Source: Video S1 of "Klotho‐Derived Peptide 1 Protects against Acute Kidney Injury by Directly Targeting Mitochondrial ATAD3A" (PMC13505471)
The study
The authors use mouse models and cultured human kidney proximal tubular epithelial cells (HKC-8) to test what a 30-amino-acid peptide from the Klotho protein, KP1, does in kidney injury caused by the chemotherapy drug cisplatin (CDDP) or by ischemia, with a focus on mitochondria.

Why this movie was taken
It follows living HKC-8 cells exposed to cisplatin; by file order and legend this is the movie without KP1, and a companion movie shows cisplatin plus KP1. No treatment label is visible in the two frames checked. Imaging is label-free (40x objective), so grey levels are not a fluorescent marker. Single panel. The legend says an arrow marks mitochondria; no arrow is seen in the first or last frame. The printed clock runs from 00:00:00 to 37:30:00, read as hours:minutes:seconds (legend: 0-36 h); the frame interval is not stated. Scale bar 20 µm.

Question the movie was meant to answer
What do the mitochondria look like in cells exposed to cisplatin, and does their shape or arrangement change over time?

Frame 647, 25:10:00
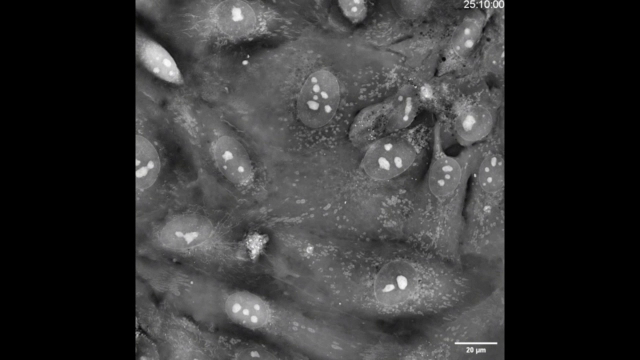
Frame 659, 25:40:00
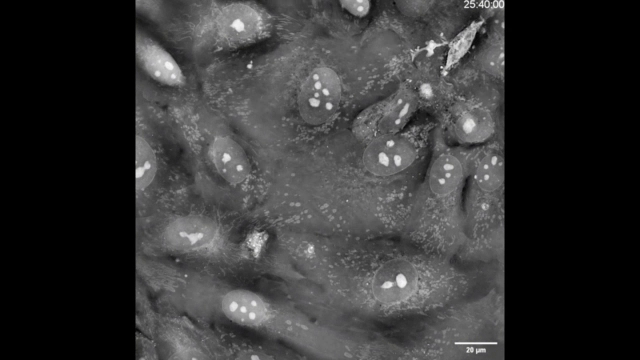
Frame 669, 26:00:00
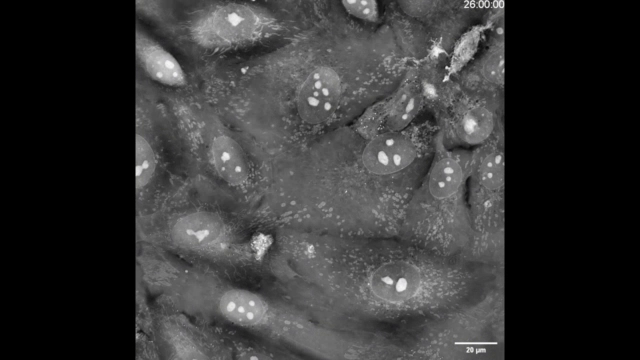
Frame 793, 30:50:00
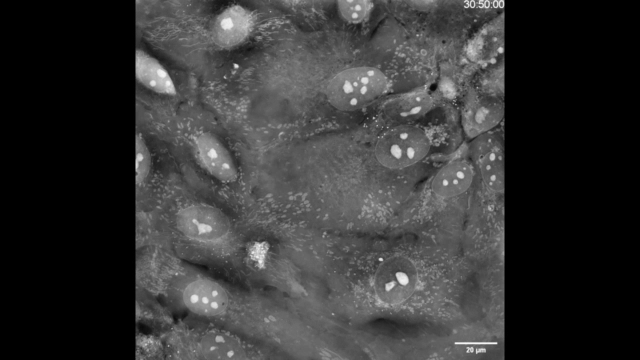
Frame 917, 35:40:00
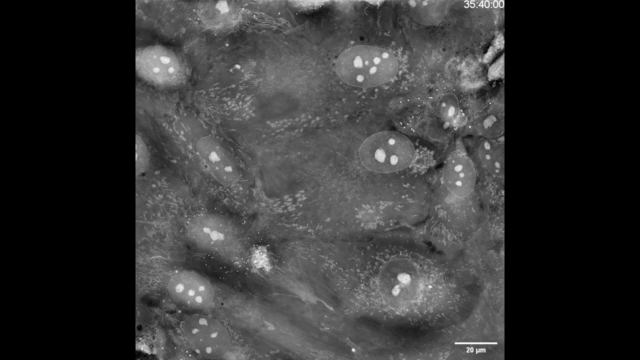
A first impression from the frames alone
One nucleus rotates for about fifteen hours, reverses direction and makes several turns amid short, crowded mitochondria. Seen: the large and small nucleoli exchange positions repeatedly from about 22:00. The nucleus first turns anticlockwise, then mainly clockwise (about four turns by my notes). It moves in bursts and becomes rounder. Known: dynein and the microtubule or actin cytoskeleton can turn nuclei in other cells. Inference: this cell still has usable ATP and working motors although its mitochondria look fragmented. Rounding and detachment from neighbours' pull may also free the nucleus. A sustained multi-turn spin in a drug-exposed, non-dividing tubular cell is not explained by the background. Caveat: the field at 30:00 looks almost identical to 29:00, so at least one apparent pause may be a repeated image.

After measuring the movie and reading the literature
One nucleus turns repeatedly inside a cisplatin-treated cell
In one kidney cell exposed to cisplatin the nucleus begins turning at about 22 hours, first one way and then about four turns the other way, while 15 other readable nuclei in two movies show no such sustained turning.

One nucleus of 16 that could be read in two movies turns several times; no untreated cells were filmed, so a drug effect cannot be tested.

The broad cell at lower right holds its nucleus at a nearly fixed angle from 10 to 20 h: the axis between its two unequal nucleoli moves by a median of 4 degrees per 10 minutes. After a wobble it starts to turn at about 22:00, goes anticlockwise by about 190 degrees until 23:50, then mainly clockwise in bursts to the end.

The first reader was right to suspect repeated images. The 25:50 image is the 24:10 scene, 29:50 to 30:10 is one image from about 29:10, and 36:10 also resembles that scene. They made the largest jumps and a false pause. With them removed the clockwise turn is about 1570 degrees, 4.4 turns. Five steps are open in direction; steps of 75 degrees or less alone give 3.4 turns.

It is the nucleus that turns. Nucleolar spacing and relative orientation stay constant and the slightly oval envelope turns with them. Texture farther out does not follow, though its correlations are low. Eight other readable nuclei in this field and seven in the cisplatin plus KP1 movie have median steps of 2 to 4 degrees. The most any of them turned was about 200 degrees, and some were followed for only 3 to 8 h.

Several results limit the reading. Successive steps are uncorrelated and sometimes reverse, and the 1-hour block test, run before cleaning, gives p = 0.006 to 0.022, so a biased wander of a loose nucleus remains possible. The nucleus rounds only slightly and after onset; a rounder nucleus in the companion does not spin, and a still nucleus swells too.

Motors and ATP are inferences. Nuclear rotation is known: in Caco-2 cells (opened) and, by title, through dynein in fibroblasts (listed). A link to short mitochondria is not supported, since neighbours that look alike do not turn (by eye).

The passages found in the source paper treat mitochondria only; Figure 9a could be read by legend alone. What is left is a well-measured single case of a known behaviour, and a warning that Movie S1 has images out of time order. Faster imaging of many untreated and treated cells, with dynein, actomyosin and LINC perturbation, would decide the cause.

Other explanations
1. Shuffled or repeated images: real, and they make the largest jumps and a false pause, but 3.4-4.4 turns remain after removal. About 2% as the full account.
2. Nucleoli moving in a still envelope: against, envelope R 0.97 and constant spacing. Under 2%.
3. Whole cell or field turning: against, outer ring does not follow, neighbours do not turn. Under 2%.
4. Undirected wandering of a loose nucleus: for, step autocorrelation is near zero and slightly negative (-0.15), steps reverse (442 deg anticlockwise) and the block test before cleaning is only p = 0.006-0.022; against, the large clockwise net. About 20%.
5. Undersampling at 10 min hides direction: steps of 75 deg or less still give -1215 deg. About 5% that the main direction is wrong; turn number uncertain by about one.
6. Occasional behaviour of HKC-8 cells without drug: not testable, no untreated movie. About 65%.
7. Rounding frees the nucleus: for, a slight fall in aspect ratio; against, it follows onset, and companion nucleus b is rounder (1.10-1.13) yet turns only -68 deg. About 10%.
8. Nuclear swelling: area rises before onset, but non-turning nucleus A also swells, 358 to 415 um2. About 5%.

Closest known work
Nearest opened: PMC6237597 (Caco-2; rotation passages). Same: rotational motion of the nucleus in an epithelial line, there said to appear driven by actomyosin. Differs: no cisplatin, differentiating confluent sheet, no turn count in the passages read. What is left as new: a measured multi-turn, reversing example in one cisplatin-exposed human tubular cell.
PMC3972233 (glioma; opened): nuclear oscillation, U87 nuclei do not rotate; its references list, by title, Levy and Holzbaur 2008 (dynein drives nuclear rotation in motile fibroblasts) and Gerashchenko 2009 (dynein as motor for nuclear rotation, vimentin as brake).
PMC2819424 (Levy and Holzbaur): tried, not in the open collection; title only.
From memory, unverified leads: Kumar et al. 2014 (actomyosin rotates the nucleus; PMC3897970 was a guessed id, not open) and Ji et al. 2007 (lamin B1 loss). Searches did not find them.
No paper on nuclear turning under cisplatin turned up; a last search was refused because the limit was reached, so absence is weak evidence.

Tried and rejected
The automatic matcher gave 180-deg flips for near-symmetric or single-nucleolus nuclei (companion c, d, f, g); such steps were excluded in a check. Nets of -1385 to -1400 deg over the late or whole record mix both directions and the misplaced images; per-phase values come from a check. Rounding and swelling as triggers were tested and not supported. Envelope fits for some control nuclei look unreliable (nucleus B, area falling to about 160 um2) and were not used. The companion insert scan flagged one image, number 99. Mitochondrial length was not measured; that comparison is by eye. The 1-h block test was not repeated after cleaning.

